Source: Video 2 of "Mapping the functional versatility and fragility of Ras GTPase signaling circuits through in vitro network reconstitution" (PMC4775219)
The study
The authors rebuild human H-Ras signalling outside cells from purified proteins. Ras is fixed on Ni-NTA beads in a solution containing a GEF (loads Ras with GTP, on), in some mixes a GAP (speeds GTP hydrolysis, off), and a fluorescent effector that binds Ras-GTP. Effector on the beads is the output.

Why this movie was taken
It compares wild-type Ras with the cancer-associated mutant G12V in a network with high GAP activity. One representative bead of each type is shown; both types share the same solution. Input: 2 µM RasGRF (GEF); GAP: 1 µM NF1-GAP; effector: C-Raf Ras-binding domain, 50 nM. Red is effector, blue marks wild-type Ras and green marks G12V Ras. Spinning-disk confocal, 20x objective; time-steps 15 min apart; no scale bar or clock in the frames seen. The file opens with a title card, and on-screen text labels the beads: the WT label is in the upper part, the G12V label lower. There are no cells.

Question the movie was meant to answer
How does the amount of effector on each bead change over time, and does it differ between wild-type and G12V Ras?

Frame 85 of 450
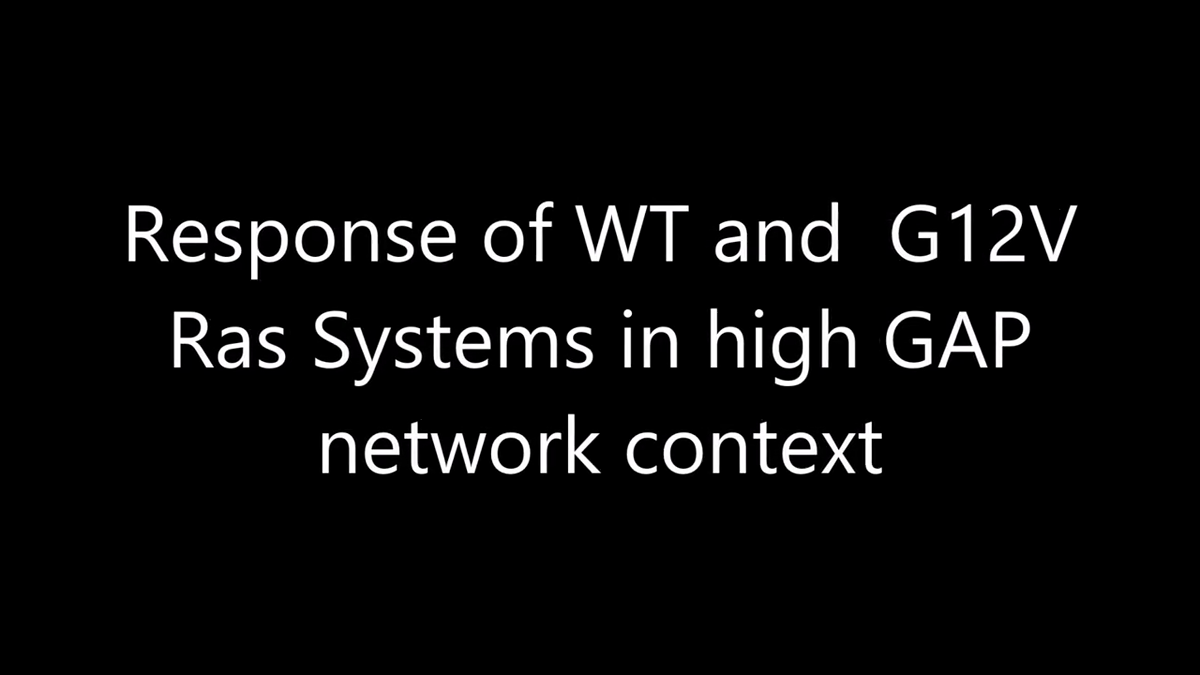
H-Ras here is a switch rebuilt from purified parts: bead-anchored Ras binds the C-Raf Ras-binding domain tightly when it carries GTP and only weakly when it carries GDP, so effector on a bead reports active Ras. RasGRF at 2 µM pries bound nucleotide out so that GTP can load, while NF1-GAP at 1 µM speeds hydrolysis back to GDP. Ras should therefore keep cycling, and the balance of the two rates sets how much effector a bead holds. From other work, NF1 inserts an arginine finger into the Ras active site, and valine at position 12 obstructs that catalytic arrangement, making G12V largely GAP-insensitive and slow to hydrolyse GTP by itself.

Because both beads share one solution, a difference between them should come mainly from the Ras allele. I would expect wild-type Ras to give a low or transient output under this much GAP, and G12V to accumulate and retain effector, perhaps over hours given the 15-minute steps.

The system's present state cannot be read: this frame is only the title card announcing the high-GAP comparison, with no bead or effector signal visible, so the starting nucleotide state and baseline binding remain unknown.

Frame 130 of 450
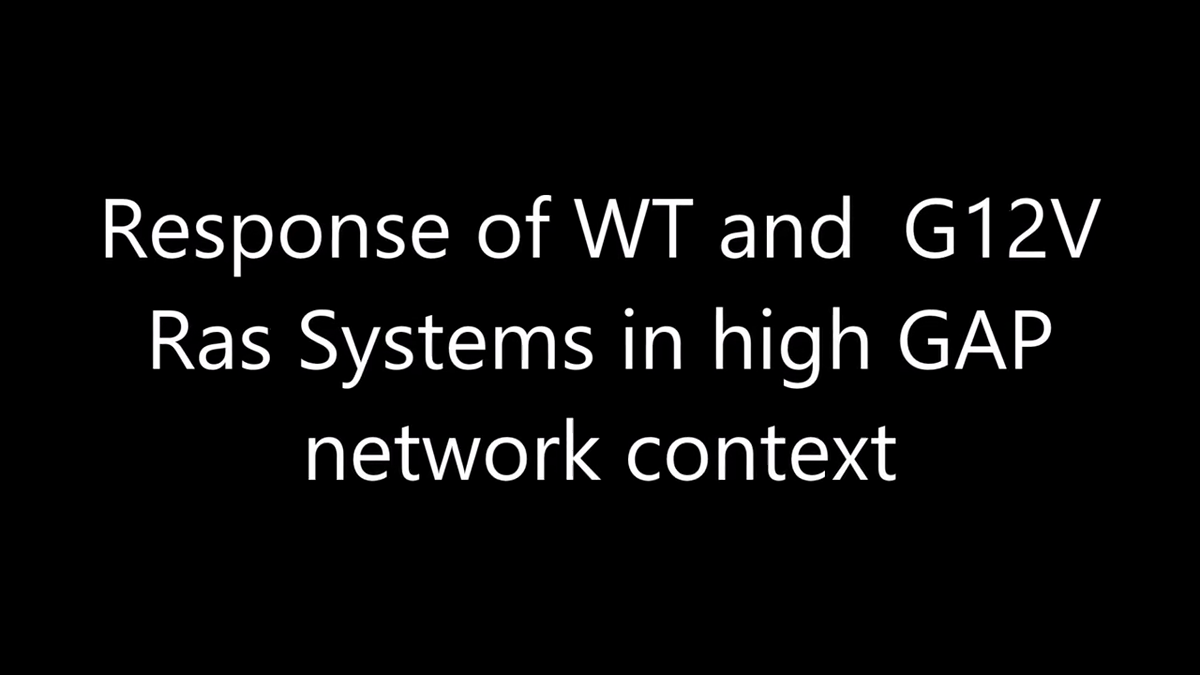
The Ras network gives no readout over this interval: the title card is still showing, with no wild-type or G12V bead and no C-Raf Ras-binding-domain signal, so nothing can be said about how much Ras on either bead carries GTP. These frames also do not count as reaction time, so the absence of signal here should not be read as a lag in GTP loading or as effective suppression by NF1-GAP. The expectation that wild-type output stays low or transient while G12V retains effector remains untested. The first bead images will matter because effector already bound at that point would set the baseline against which later gain or loss on each bead has to be judged.

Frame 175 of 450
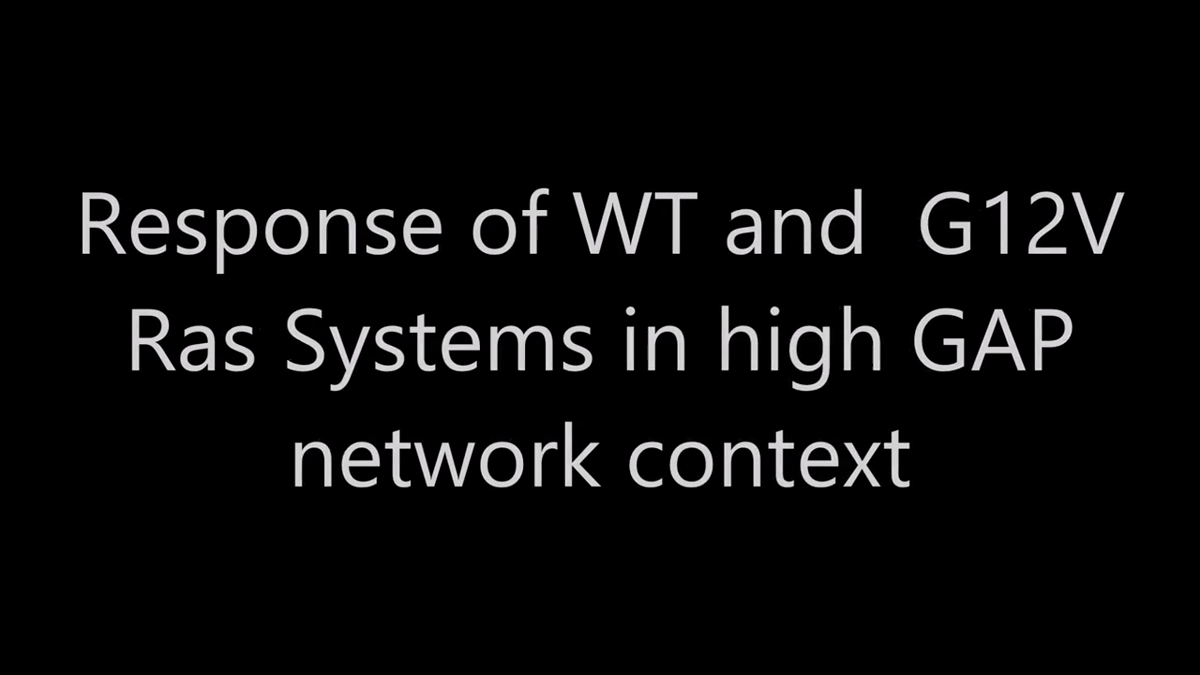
The Ras network still gives no readout: only the title card is on screen, now starting to fade, and neither the wild-type nor the G12V bead has appeared. The fading is an edit in the movie and says nothing about effector leaving Ras or GTP being hydrolysed, so the nucleotide state of both alleles remains unknown and the prediction of low or transient wild-type output against sustained G12V output is still untested.

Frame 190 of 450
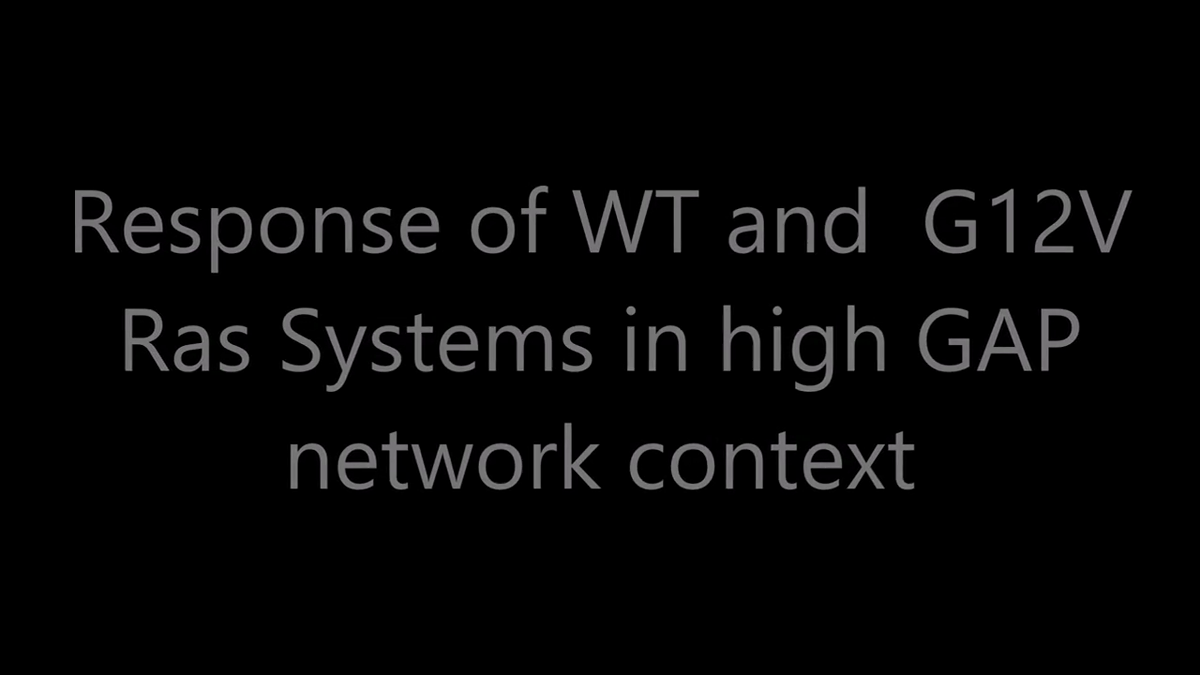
The Ras network remains unobserved: the title card is still fading, and no wild-type or G12V bead and no bound C-Raf Ras-binding domain can be seen, so neither allele's GTP state can be inferred and no reaction time has been shown.

When the beads do appear, both the level and the course of effector on each will matter. Effector is present at only 50 nM, and reported affinities of the C-Raf domain for active Ras range from low nanomolar for H-Ras (PMC8301913) to a few hundred nanomolar for K-Ras (PMC7895934), so its signal should probably follow Ras-GTP but could be limited by effector supply if the beads carry much Ras. Two beads in one solution would then also draw on the same effector pool, so a loss from wild-type Ras while G12V gains could reflect competition as well as NF1-driven hydrolysis. That remains a guess until bead images are available.

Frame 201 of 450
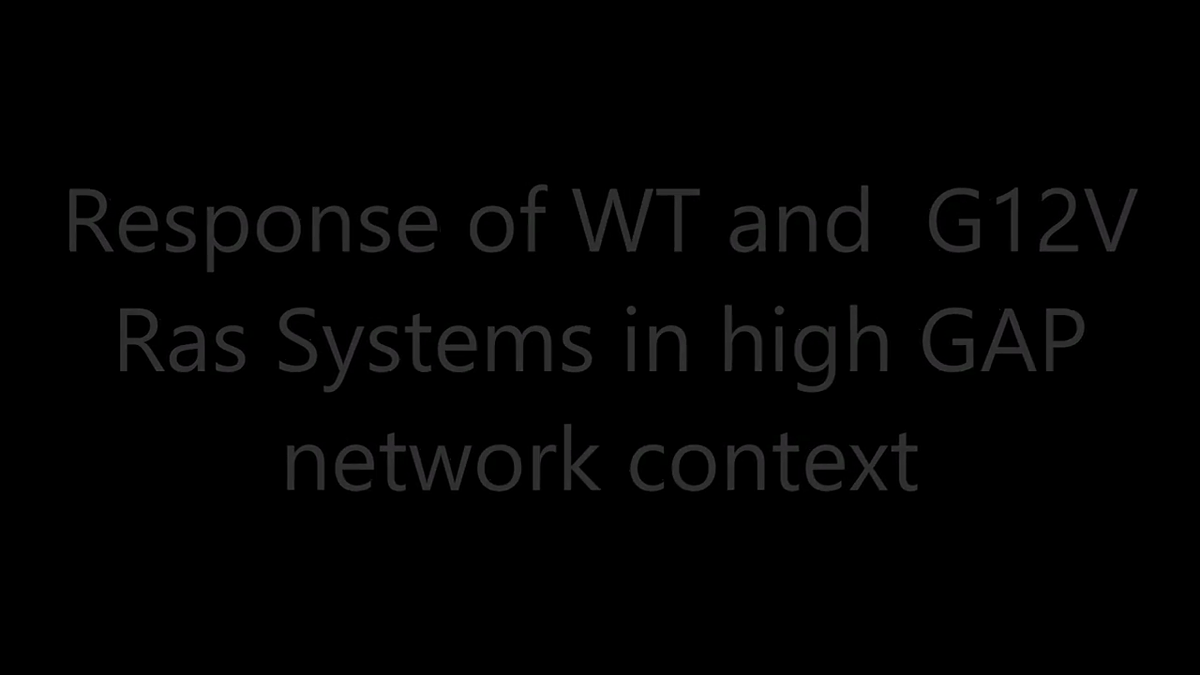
The Ras network is still unobserved: the title card has nearly faded out, and even with the frame brightened there is no wild-type or G12V bead and no C-Raf Ras-binding-domain signal behind it. The dimming belongs to the edit, so it carries no information about effector release or GTP hydrolysis on either allele, and no reaction time has been shown.

The competing readings therefore stand as before: NF1-GAP holding wild-type Ras low while G12V escapes it, with possible competition for the 50 nM effector, remain predictions that only the bead images can test.

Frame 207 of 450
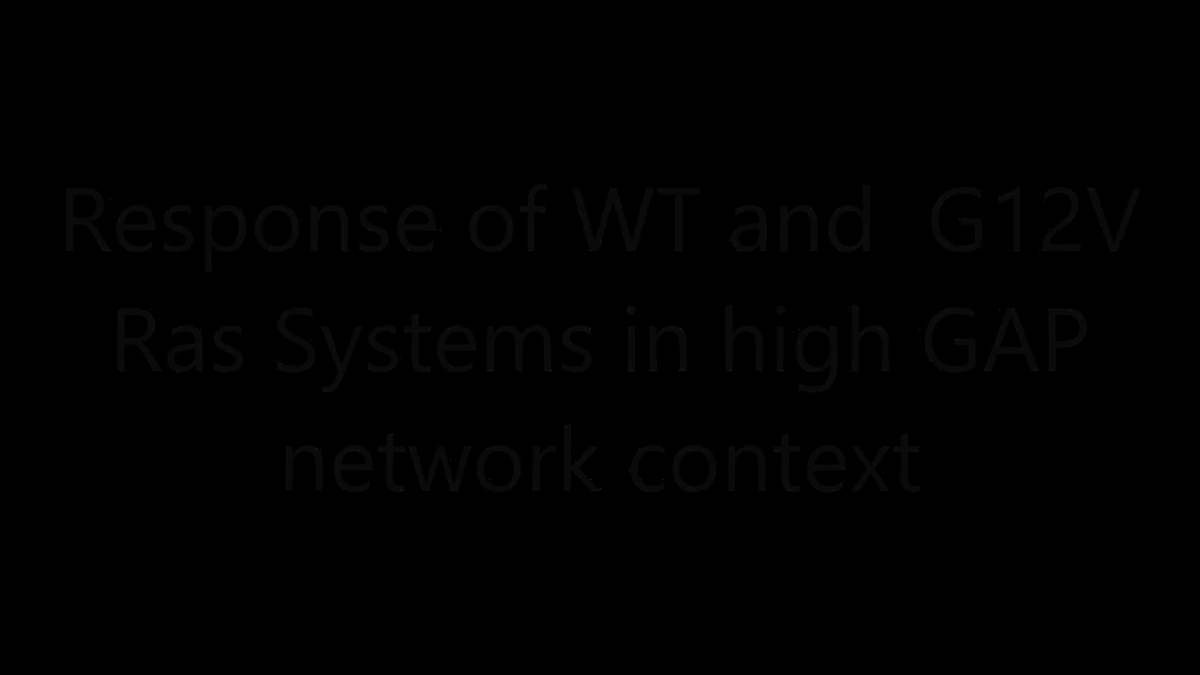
The Ras network still gives no readout: the last trace of the title card is fading, and even with strong brightening neither the wild-type nor the G12V bead, nor any bound C-Raf Ras-binding domain, can be seen behind it. The GTP state of both alleles therefore remains unknown, and no reaction time has been shown.

When the beads appear, the first images may not catch the start of the reaction. With 2 µM RasGRF and 1 µM NF1-GAP, loading and hydrolysis on wild-type Ras could probably shift much of the way toward balance within one 15-minute step, so a brief early pulse of effector could be missed, and a low first reading would not by itself show that wild-type Ras was never activated.

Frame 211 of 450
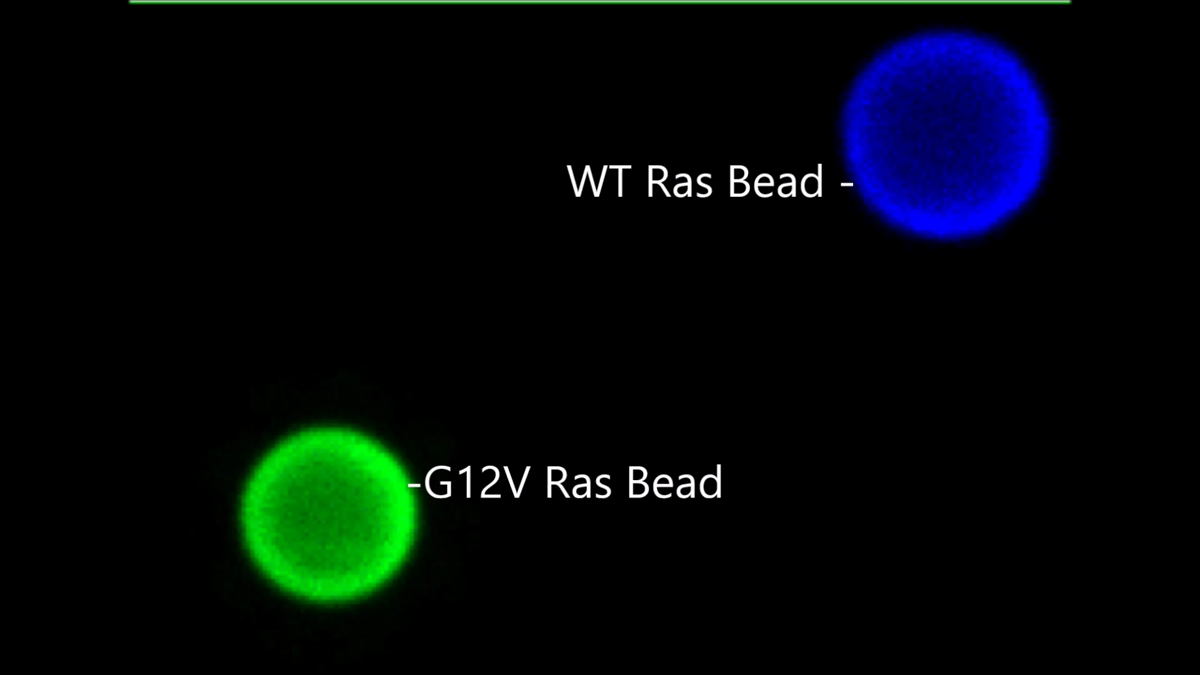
Both Ras alleles are now in view, with no detectable C-Raf Ras-binding domain on either bead, so the network shows little or no Ras-GTP output here. The wild-type bead shows only its own marker and the G12V bead only its own, without the mixed signal that bound effector should add. The simplest reading is that this is at or near the start, with Ras on both beads still mostly GDP-bound before RasGRF has loaded much GTP. It is also possible that this is an identifying still without the effector channel, or that binding is below the display threshold, so zero activity is not established.

Each marker is strongest in a shell at the bead's edge and weaker inside. If it follows Ras, most of the Ras is probably held in the outer layer, where RasGRF, NF1-GAP and effector would reach it first, so output should appear as a rim. Marker brightness cannot be compared between alleles as a measure of Ras amount or activity. No difference in activation is visible yet.

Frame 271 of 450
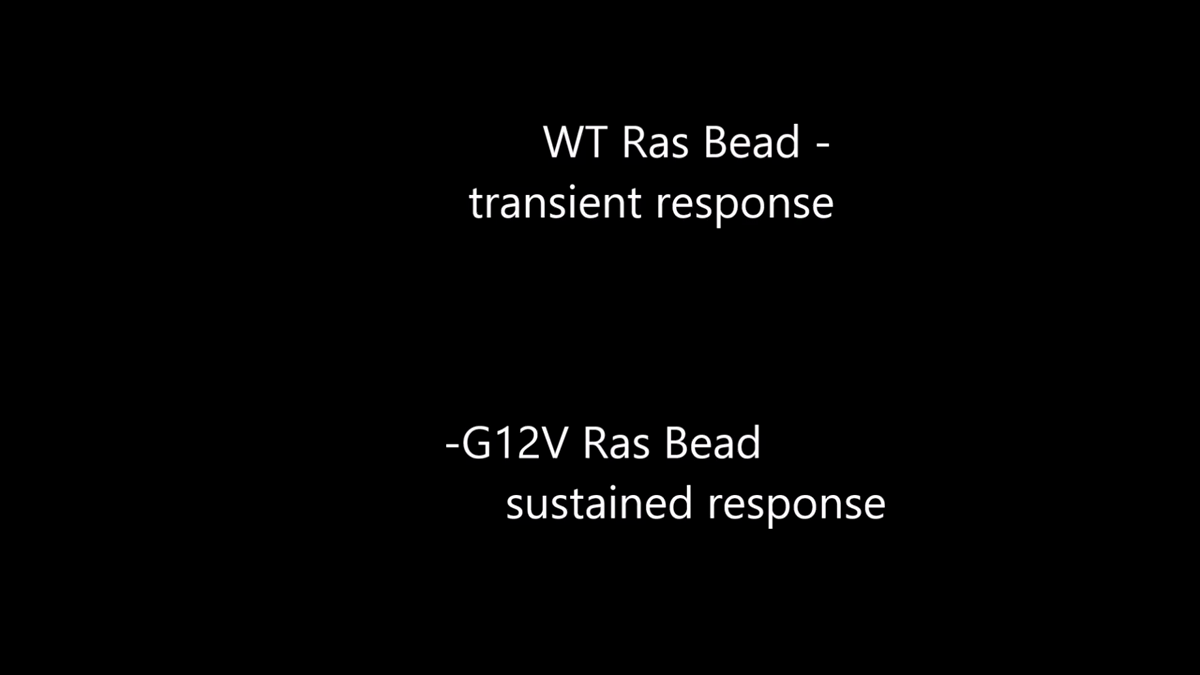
Neither Ras allele shows detectable bound C-Raf Ras-binding domain here. Both identity markers have disappeared while the labels remain, so this is probably the effector view before visible binding; it does not show Ras leaving the beads. It agrees with the preceding still, which identified the beads and showed no effector on either. The background has been cut to black, so weak binding could be hidden and zero activity is still not established.

The new captions, "transient response" for wild type and "sustained response" for G12V, are the authors' conclusions and have not yet been seen in the beads. A transient would require RasGRF to load GTP on wild-type Ras before net hydrolysis through NF1-GAP catches up. Over hours, GAP-driven cycling might also raise GDP in solution, so that RasGRF reloads Ras with GDP. Because RasGRF could exchange nucleotide on G12V too, a lasting G12V signal would argue against GTP depletion as the sole cause and favour resistance to NF1-GAP.

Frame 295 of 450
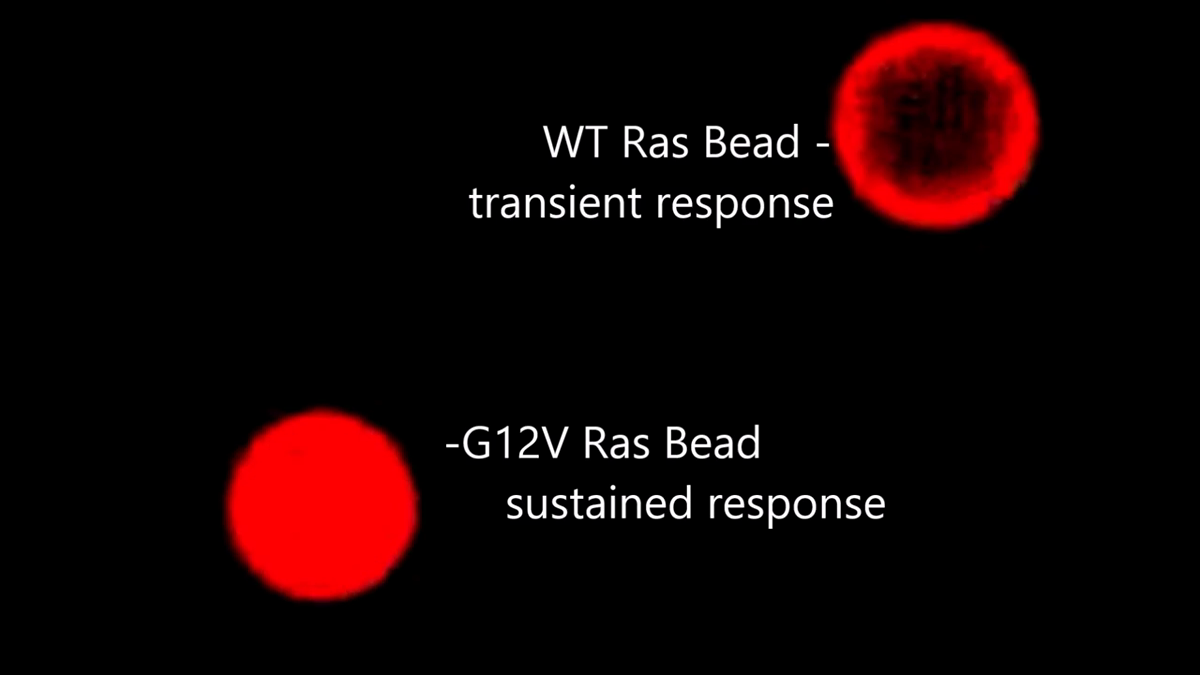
RasGRF is now loading GTP onto both alleles faster than it is lost, so C-Raf Ras-binding domain accumulates on both beads, with G12V well ahead. Neither bead shows effector for the span of about three time-steps, perhaps because the input had not yet acted or binding was below the display cut-off. Wild-type Ras then holds only a faint rim, roughly a third as bright as the strong G12V rim, and G12V already has some signal inside. One 15-minute step later wild-type Ras has a bright, thicker rim, and G12V reaches display saturation across nearly the whole bead. Its uniform fill therefore does not prove even binding, and further gains would be hidden.

Wild-type Ras is thus activated despite 1 µM NF1-GAP, but its lower output fits GTP being hydrolysed as it loads. In the study's companion movie without GAP, both alleles also start without detectable effector and rise almost together. That makes GAP resistance the likelier source of G12V's lead here, and GTP carried over from purification unlikely, though more Ras on this G12V bead could contribute. The simultaneous gains give no sign yet of G12V drawing effector off wild-type Ras.

Wild-type output is still climbing between separate time-steps, so my guess that its pulse might be missed within 15 minutes looks wrong. No decline is visible, so "transient" remains untested.

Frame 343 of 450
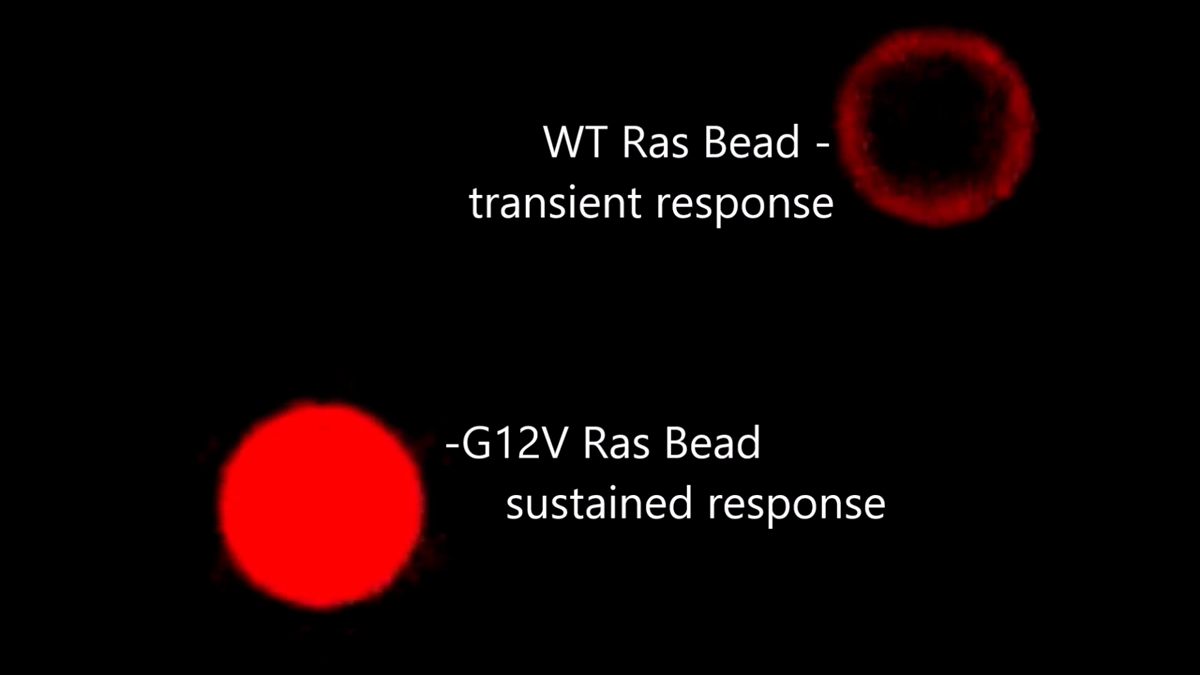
Wild-type Ras is now losing its output: bound C-Raf Ras-binding domain peaks early in this interval, about 30 minutes after effector first appeared, with a thick rim and some signal inside. It then falls to about half within an hour and to about a quarter by the end, as a thin, dim rim and a nearly empty interior. This decline directly shows the transient response. G12V Ras stays saturated, and its bead looks slightly wider while the faint fringe around it brightens, which probably reflects further effector gain, so general bleaching or effector loss is unlikely.

Fixed loading and hydrolysis rates would normally bring wild-type Ras to a plateau, so something in the system is probably shifting slowly. NF1-driven cycling may be turning GTP into GDP, so that RasGRF increasingly reloads wild-type Ras with GDP, while G12V holds its GTP longer. Alternatively, G12V may be drawing down the shared 50 nM effector; I discounted this when both beads were gaining, but their opposite courses reopen it. In the companion movie without GAP, wild-type Ras keeps a high output beside G12V for hours, so competition from G12V alone probably does not cause the fall and NF1-GAP is probably needed. Competition could still add to it once hydrolysis has weakened wild-type Ras.

